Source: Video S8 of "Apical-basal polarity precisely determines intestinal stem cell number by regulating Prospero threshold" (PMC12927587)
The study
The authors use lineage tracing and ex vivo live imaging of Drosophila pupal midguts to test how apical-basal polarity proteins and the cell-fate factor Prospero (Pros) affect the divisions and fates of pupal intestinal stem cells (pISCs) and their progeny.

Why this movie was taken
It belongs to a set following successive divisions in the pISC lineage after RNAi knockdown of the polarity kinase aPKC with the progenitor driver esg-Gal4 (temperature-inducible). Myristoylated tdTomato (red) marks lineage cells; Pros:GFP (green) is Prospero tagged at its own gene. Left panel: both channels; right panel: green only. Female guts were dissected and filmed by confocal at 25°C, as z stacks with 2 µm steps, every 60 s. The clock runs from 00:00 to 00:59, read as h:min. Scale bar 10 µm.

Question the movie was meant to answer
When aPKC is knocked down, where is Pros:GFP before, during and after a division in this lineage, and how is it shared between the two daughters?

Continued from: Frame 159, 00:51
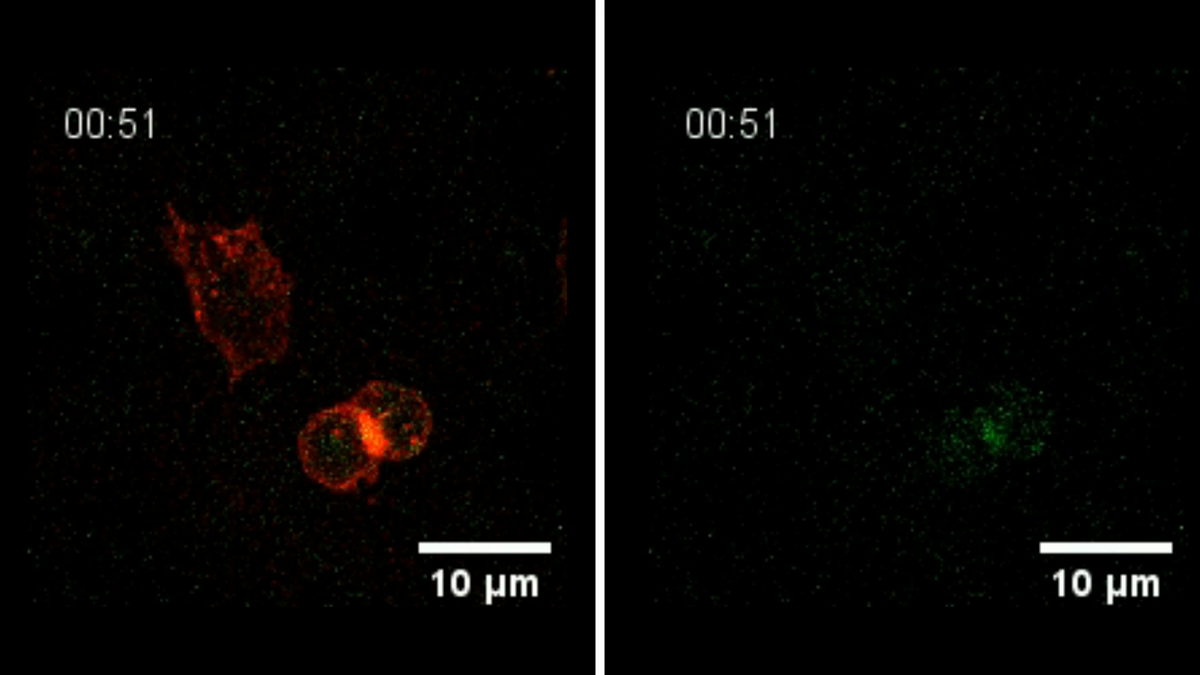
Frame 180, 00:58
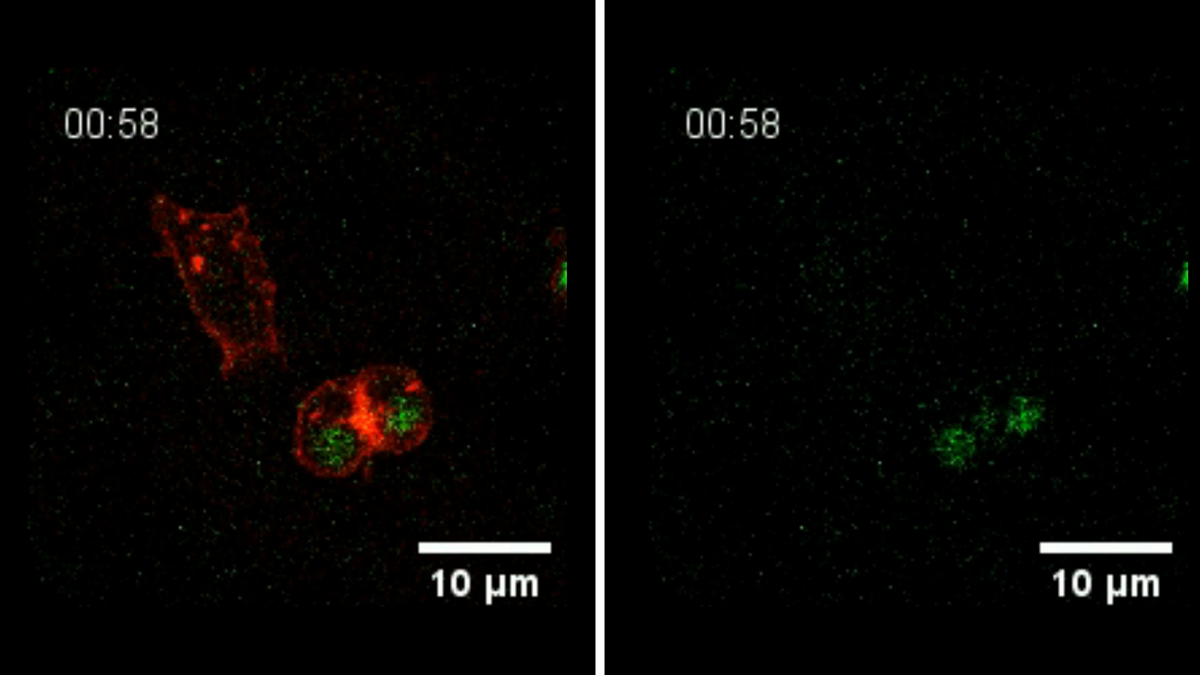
Pros returns to the nuclei of both daughters, completing its cycle from nucleus to cortex and back. Pros:GFP gathers inside both cells at 00:52 and forms a compact patch in each by 00:53. By 00:58 each patch is about 3 µm wide in a tdTomato-poor area and more than twice as bright as at 00:52, while the outer rings have faded. Release from the cortical tether and import through rebuilt nuclear envelopes would explain this, roughly 12 minutes after anaphase onset. The faint cluster at 00:51 was therefore probably early re-entry.

The two patches gain strength together and the daughters' signals stay within about 15% of each other, with neither consistently ahead. Pros is therefore shared about equally, consistent with the unpolarized cortex.

Not all Pros leaves the membrane. The pool at the contact outshines both nuclei at 00:52 and still holds about half that brightness at 00:58, too much for tdTomato bleed-through. Adaptor-bound Pros is probably retained longest at the cleavage plane.

Blebbing has largely stopped, and the dense membrane at the contact spreads into a branched shape, with puncta appearing in both daughters, probably through membrane trafficking. Abscission remains unresolved. The angular neighbour shows no nuclear Pros.

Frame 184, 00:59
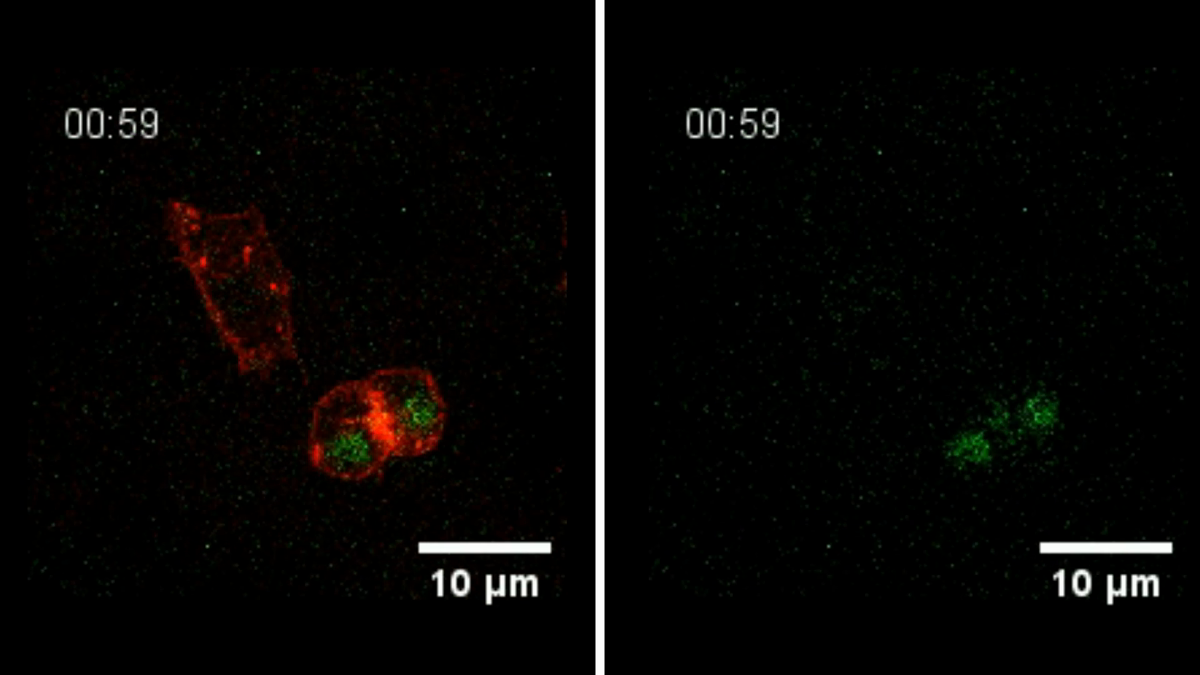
The two daughters keep Pros in their nuclei as they settle into early interphase. Pros:GFP still fills a compact patch about 3 µm wide in each, on the side away from their contact, and the outer cortex stays free of a ring. The two patches are equally bright and the two cells carry the same signal to within a few per cent in this plane, so inheritance looks equal. Pros also remains at the contact, where dense tdTomato-labelled membrane persists, so abscission is unresolved. Both outlines stay smooth and unblebbed.

The neighbour rearranges its puncta and holds a fine process toward the daughters; its faint internal speckle forms no nuclear patch.

Across this division, then, Pros goes from nucleus to unpolarized cortex to both nuclei in similar amounts. This fits loss of aPKC-dependent exclusion in a cell that can still tether Pros, probably a stem-like progenitor. It fits a normal enteroendocrine mother cell less well, because the companion movies' strongly Pros-positive dividing cells, probably such mothers, hold mitotic Pros throughout the cell body. Without a matched control or later fate markers, the cell's identity stays unproven.

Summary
In this lineage, Prospero sits in the interphase nucleus, moves to the cortex at mitosis, probably through an adaptor such as Miranda, and returns to the daughter nuclei. At 00:00-00:08 an angular cell holds Pros:GFP in one central patch, probably the nucleus, and withdraws its processes. By 00:11 it has rounded for mitosis and Pros rings its cortex. For about 30 minutes the cell stays rounded without cleaving while its surface blebs and recovers, and the Pros ring never settles into a crescent, though its dim centre fills partly by 00:36-00:40. It elongates at 00:41, probably in anaphase, furrows by 00:42 and forms two nearly equal daughters by 00:44. Both keep cortical Pros until roughly 00:50, most strongly at their contact. Pros gathers inside them from 00:52 and forms compact patches, probably nuclear, by 00:53, which persist to 00:59 as blebbing largely stops. Abscission is never resolved. The neighbouring lineage cell stays in apparent interphase, without nuclear Pros.

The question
The movie clearly answers where Pros goes in this one division: nuclear before (00:00), around most of the cortex during mitosis (00:11, 00:33), on both daughters' cortices after cleavage (00:46), then in both nuclei (00:58-00:59). Averaged over mitosis, the ring varies little around the cell, whereas a companion movie of an asymmetric division, probably an unperturbed pISC, shows a lasting crescent. This cell divides in the imaging plane, so a crescent along the final axis should have been visible. From 00:52 to 00:59 the daughters' Pros signals stay within about 15% of each other, with neither consistently ahead.

What aPKC does is only partly answered. A uniform ring is what loss of aPKC does to Miranda in neuroblasts (PMC6361133). A normal enteroendocrine mother cell is a weaker explanation: the strongly Pros-positive dividing cells in companion movies, probably such mothers, carry Pros throughout the cell body at mitosis. The modest Pros and cortical ring suggest a stem-like progenitor instead. Knockdown is not verified here, and there is no matched control or later fate.

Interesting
1. The mitotic cell blebs for about 30 minutes (00:13-00:43), often reusing a site, while little Pros enters the blebs. aPKC loss is not needed: the companion cell with a clear Pros crescent blebs at least as much, and its Pros also stays at the bleb base, while strongly Pros-positive cells, including the one in the probable later aPKC-knockdown movie, round up almost without blebs. Blebbing may therefore belong to progenitor divisions, or reflect ex vivo stress or light. The blebbing is certain, its cause unknown. Film controls at lower light with myosin, Moesin and chromosome markers.

2. The cell divides almost at right angles to its interphase long axis (about 84 degrees), with the retraction fibre ending near the waist (00:41), so the spindle did not follow the old tail. aPKC loss, crowding or spindle rotation could explain this. The angle is firm in this plane; depth is not visible. Track spindles in 3D in controls and knockdowns.

3. Pros is two to three times brighter in the daughters' nuclei (00:55-00:59) than in the mother's (00:00-00:08). Packing the same protein into two smaller nuclei could roughly double its concentration, but the signal summed over the visible cell area also nearly doubles. New synthesis, a better focal position or tag maturation could add to it. The brightening is firm, its source open. Sum GFP through whole z stacks, or photoconvert tagged Pros before mitosis.

4. A Pros pool stays at the daughters' contact while the outer rings vanish, outshining the nuclei at 00:52 and halving by 00:58. It is too bright for tdTomato bleed-through. The pool is certain; that it is Pros held by an adaptor at the cleavage plane is a guess. Co-image Miranda and a midbody marker.

